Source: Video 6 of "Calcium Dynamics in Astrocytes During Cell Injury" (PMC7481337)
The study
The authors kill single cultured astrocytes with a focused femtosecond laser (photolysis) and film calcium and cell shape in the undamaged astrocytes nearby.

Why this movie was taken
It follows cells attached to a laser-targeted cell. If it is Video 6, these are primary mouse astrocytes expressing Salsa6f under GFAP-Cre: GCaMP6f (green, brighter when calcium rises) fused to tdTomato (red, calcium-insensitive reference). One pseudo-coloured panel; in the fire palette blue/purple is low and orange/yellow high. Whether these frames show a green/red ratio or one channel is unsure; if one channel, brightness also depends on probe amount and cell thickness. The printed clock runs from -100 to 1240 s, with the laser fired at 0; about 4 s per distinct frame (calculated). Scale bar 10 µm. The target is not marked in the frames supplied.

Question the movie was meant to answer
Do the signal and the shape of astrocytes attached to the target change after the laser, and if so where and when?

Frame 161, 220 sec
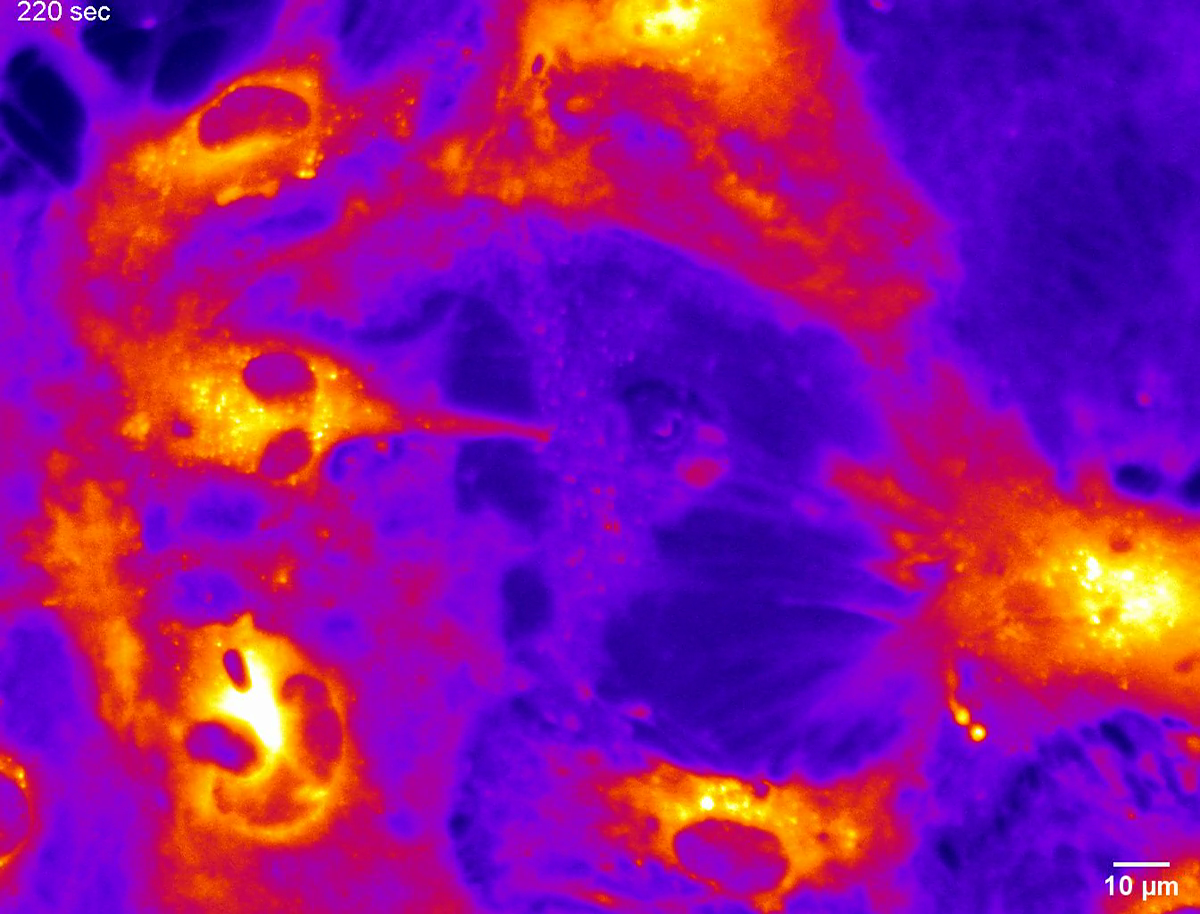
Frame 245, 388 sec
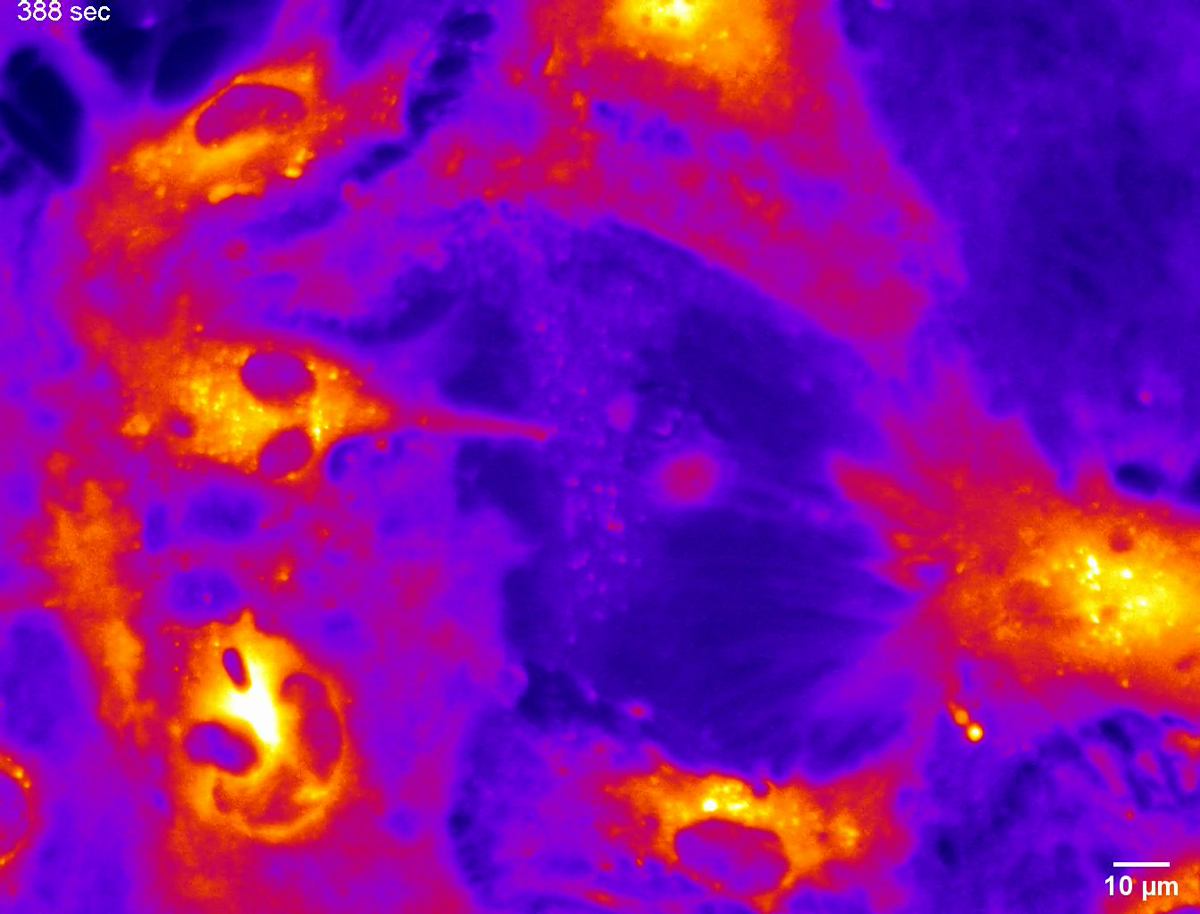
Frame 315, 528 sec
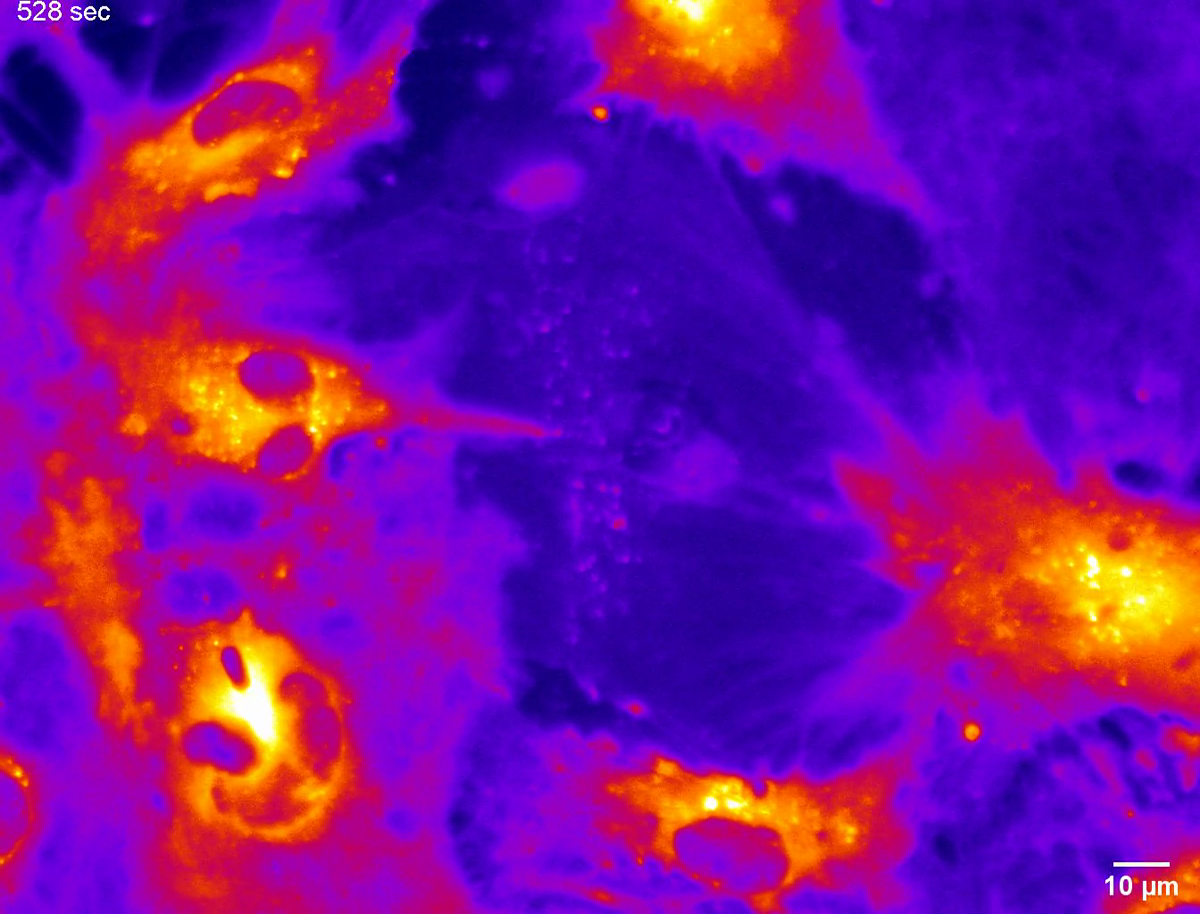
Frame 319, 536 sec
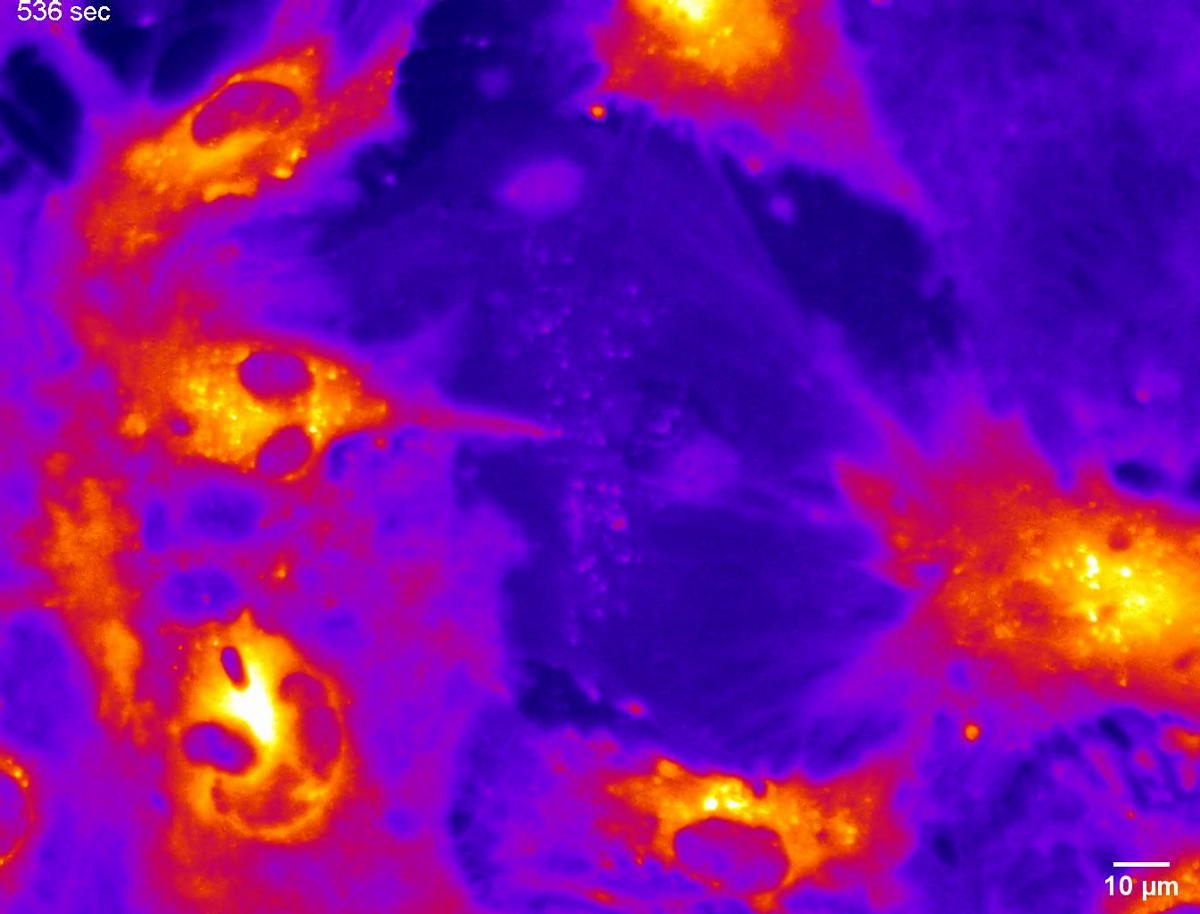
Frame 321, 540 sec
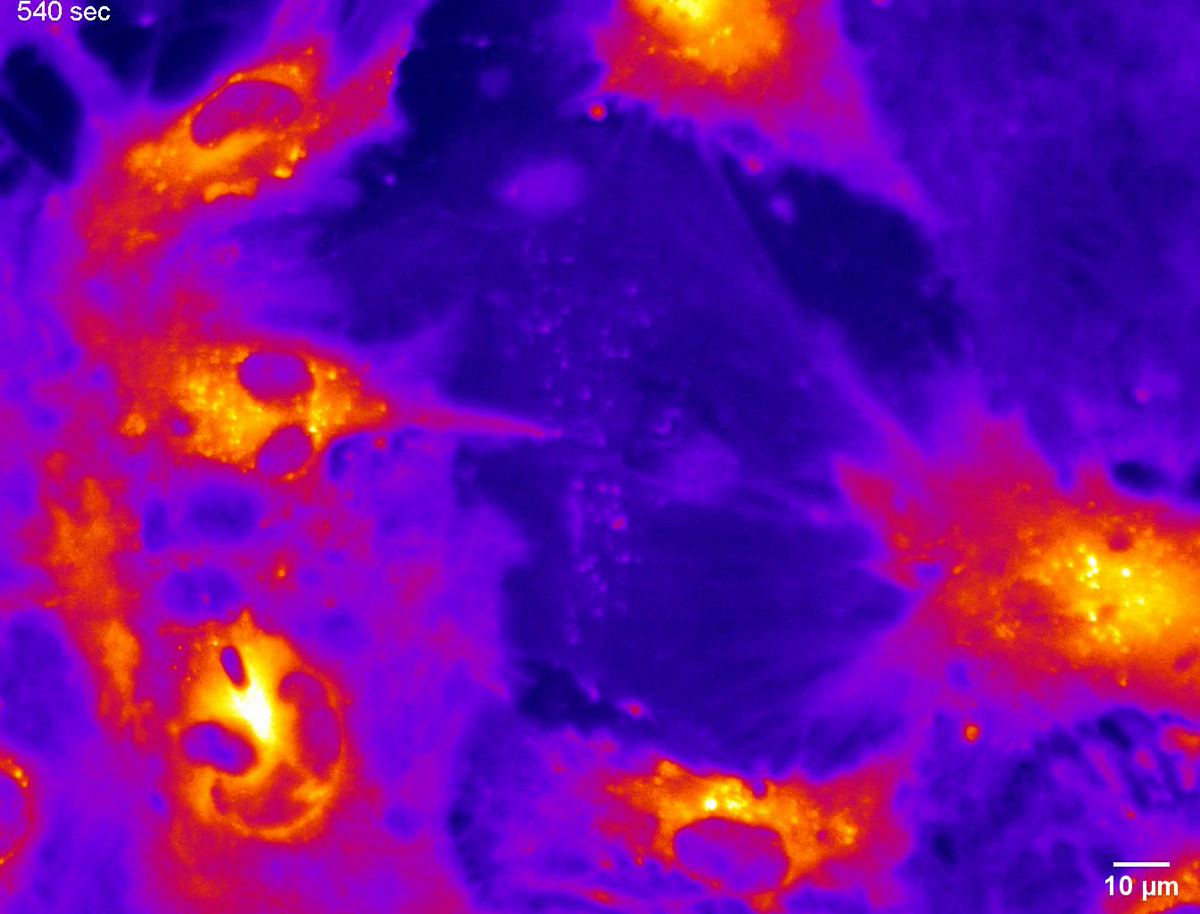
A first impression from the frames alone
A second cell, or a large part of one, loses its contents 7-9 minutes after the shot without withdrawing its edge. Frames: the roughly 20 µm wide sheet keeps its outer border until about 420 s, then fades across its whole width by about 528 s. The bright upper body does not gain signal, and an isolated oval is left behind. Knowledge: soluble probe escapes through a permeable membrane, while contraction sweeps the edge inward. Inference: this is delayed secondary rupture of a bystander that survived the first calcium rise, perhaps from calcium overload, tearing or toxic release. It would mean that one targeted death can cause another minutes later.

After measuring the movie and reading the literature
Cell sheet empties minutes after nearby laser kill
In one movie, one broad sheet of astrocyte next to a laser-killed cell lost its fluorescent contents almost everywhere at once, seven to nine minutes after the shot, while its edge facing the dead cell stayed put; this looks like a late leak, but whether the sheet was a separate cell and what made it leak are untested.

What cannot be tested comes first. This field has no dye entry, red channel, phase images or sham shot, so leakage is inferred and cause is open. The count is one sheet in one movie, and 0 of 5 other movies showed it; those negatives are weak, since one ends at 420 s and an automatic test missed a visible loss in another.

One astrocyte was shot at time 0 and emptied over two to three minutes. Above it lay a broad, flat sheet of astrocyte cytoplasm. The sheet brightened with its neighbours at the shot, dimmed slowly from about 220 s, and vanished between 420 and 540 s.

The observation holds. Half-loss came at 476 s with an interquartile range of 16 s, and medians agreed within 4 s in six of six bins along 126 µm. The border with the dead cell moved less than 2 µm to 440 s in four of four places while its contrast faded; elsewhere in the same movie a truly moving edge withdrew about 7 µm. Six of six neighbours kept their pre-shot level while the sheet's two ends fell to a quarter, so bleaching and focus do not explain it.

Several measurements qualify this. The loss was a fade over about 100 s, not a burst. Other margins did part: a gap opened beside the upper-left astrocyte, and the bridge to the upper body broke into beads. In one limb the fading was not perfectly proportional. The area outside a faint outline ended as dark as bare glass, so detachment is possible.

The isolated oval is not a nucleus left behind. It formed from beads and swelled more than threefold in area while fading, as the target's bleb did after lysis. That parallel, and the fall below resting level, favour membrane leak over a calcium change in this green-only signal. An attached cell in Fig 3A shows that a late drop alone can be a mere return to baseline.

What emptied may be a second cell or a lobe torn from the upper astrocyte. No nucleus was identified and the region reaches the frame edge. Calcium overload has no specific support, because the sheet's early level was ordinary. Sublethal laser damage, tension, released factors, imaging light and coincidence all remain.

The paper prints this field in Fig 1C, dark gaps included, without remark. Its laboratory's earlier paper discusses secondary injury and tension in neighbours. This is one real, unremarked case of a known kind, with its cause untested.

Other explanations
Identity of the sheet:
1. Lobe of the upper astrocyte, severed at a beaded bridge, about 40%. For: pearls from about 400 s, body intact, seam parting while loss accelerates, no nucleus identified in the sheet. Against: a row of holes marks the seam before the shot; decline starts at about 220 s, before the bridge breaks.
2. Part of the target that resealed, about 10%. For: the target column merges visually with the sheet before the shot. Against: a sharp border by 140 s and a faint outline crossing the former sheet at 600 s.
Process:
3. Folding, lifting or detachment, about 13%. For: no ghost outside the outline, seams part. Against: the lower edge stays in place while it dims.
4. Withdrawal into the body, about 5%. Against: stable lower edge, synchronous loss, and the larger body ROI did not gain (150.5 to 145.4). The body continues out of frame, so mass balance cannot be closed.
5. Calcium fall in a single-channel signal, about 4% as sole cause. Fig 1C labels this field as GCaMP signal, so calcium can contribute before 220 s. An attached-cell trace in Fig 3A holds a plateau and then drops at roughly 280-340 s to near its baseline (read by eye), which shows that a late drop can be only a return to baseline. Here the sheet went to a quarter of its resting level.
6. Bleaching, focus or codec, under 3%. Six neighbours stayed level.
Cause, not separable here: sublethal laser or cavitation damage (lower sheet edge about 33 µm from the shot, calculated), tension, released factors, imaging phototoxicity (Fig 1C shows this field at -15 min), or coincidence.

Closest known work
PMC7481337 (opened): same field printed in Fig 1C; reports dye loss from the target by lysis, not the second loss.
PMC5927416 (opened at passages), nearest other paper: same laboratory and method. It cites secondary-injury death of healthy cells through mediators from dying cells, and suggests that pulling by the target raises tension in neighbours. The passages read describe extension and phagocytosis by neighbours, not late lysis. What is left as new is one timed, mapped example of an unshot compartment emptying after a single-cell shot.
PMC9364045 (opened at passages): photolysis disrupts neighbours' calcium; no second lysis in the passages read.
PMC11947162 (abstract only): ferroptotic death spreads through membrane contacts; different trigger, and no ferroptosis evidence here.
PMC5766267 (abstract only): bubble lysis leaves adjacent cells unlysed; different laser mechanism.

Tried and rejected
- A first scaling fit suggested a constant subtraction, but the mask included the edge of the bright body. Limb-only masks gave nearly uniform fractional loss, with the right-limb correlation reported above.
- Upper-body gain in a small ROI (181 to 189) vanished in a larger ROI (150.5 to 145.4).
- Specially sustained calcium in the sheet: inside the neighbour range.
- A straight vertical edge in the difference map suggests codec blocks; small steps near it were not interpreted.
- The target's half-loss spread (32-112 s) mixes leak with calcium decay and was not used for a rate comparison.
- The Fig 3A late step as a second example of lysis: rejected, it returns to near baseline.
- A search on laser-microbeam lysis zones gave no closer paper.

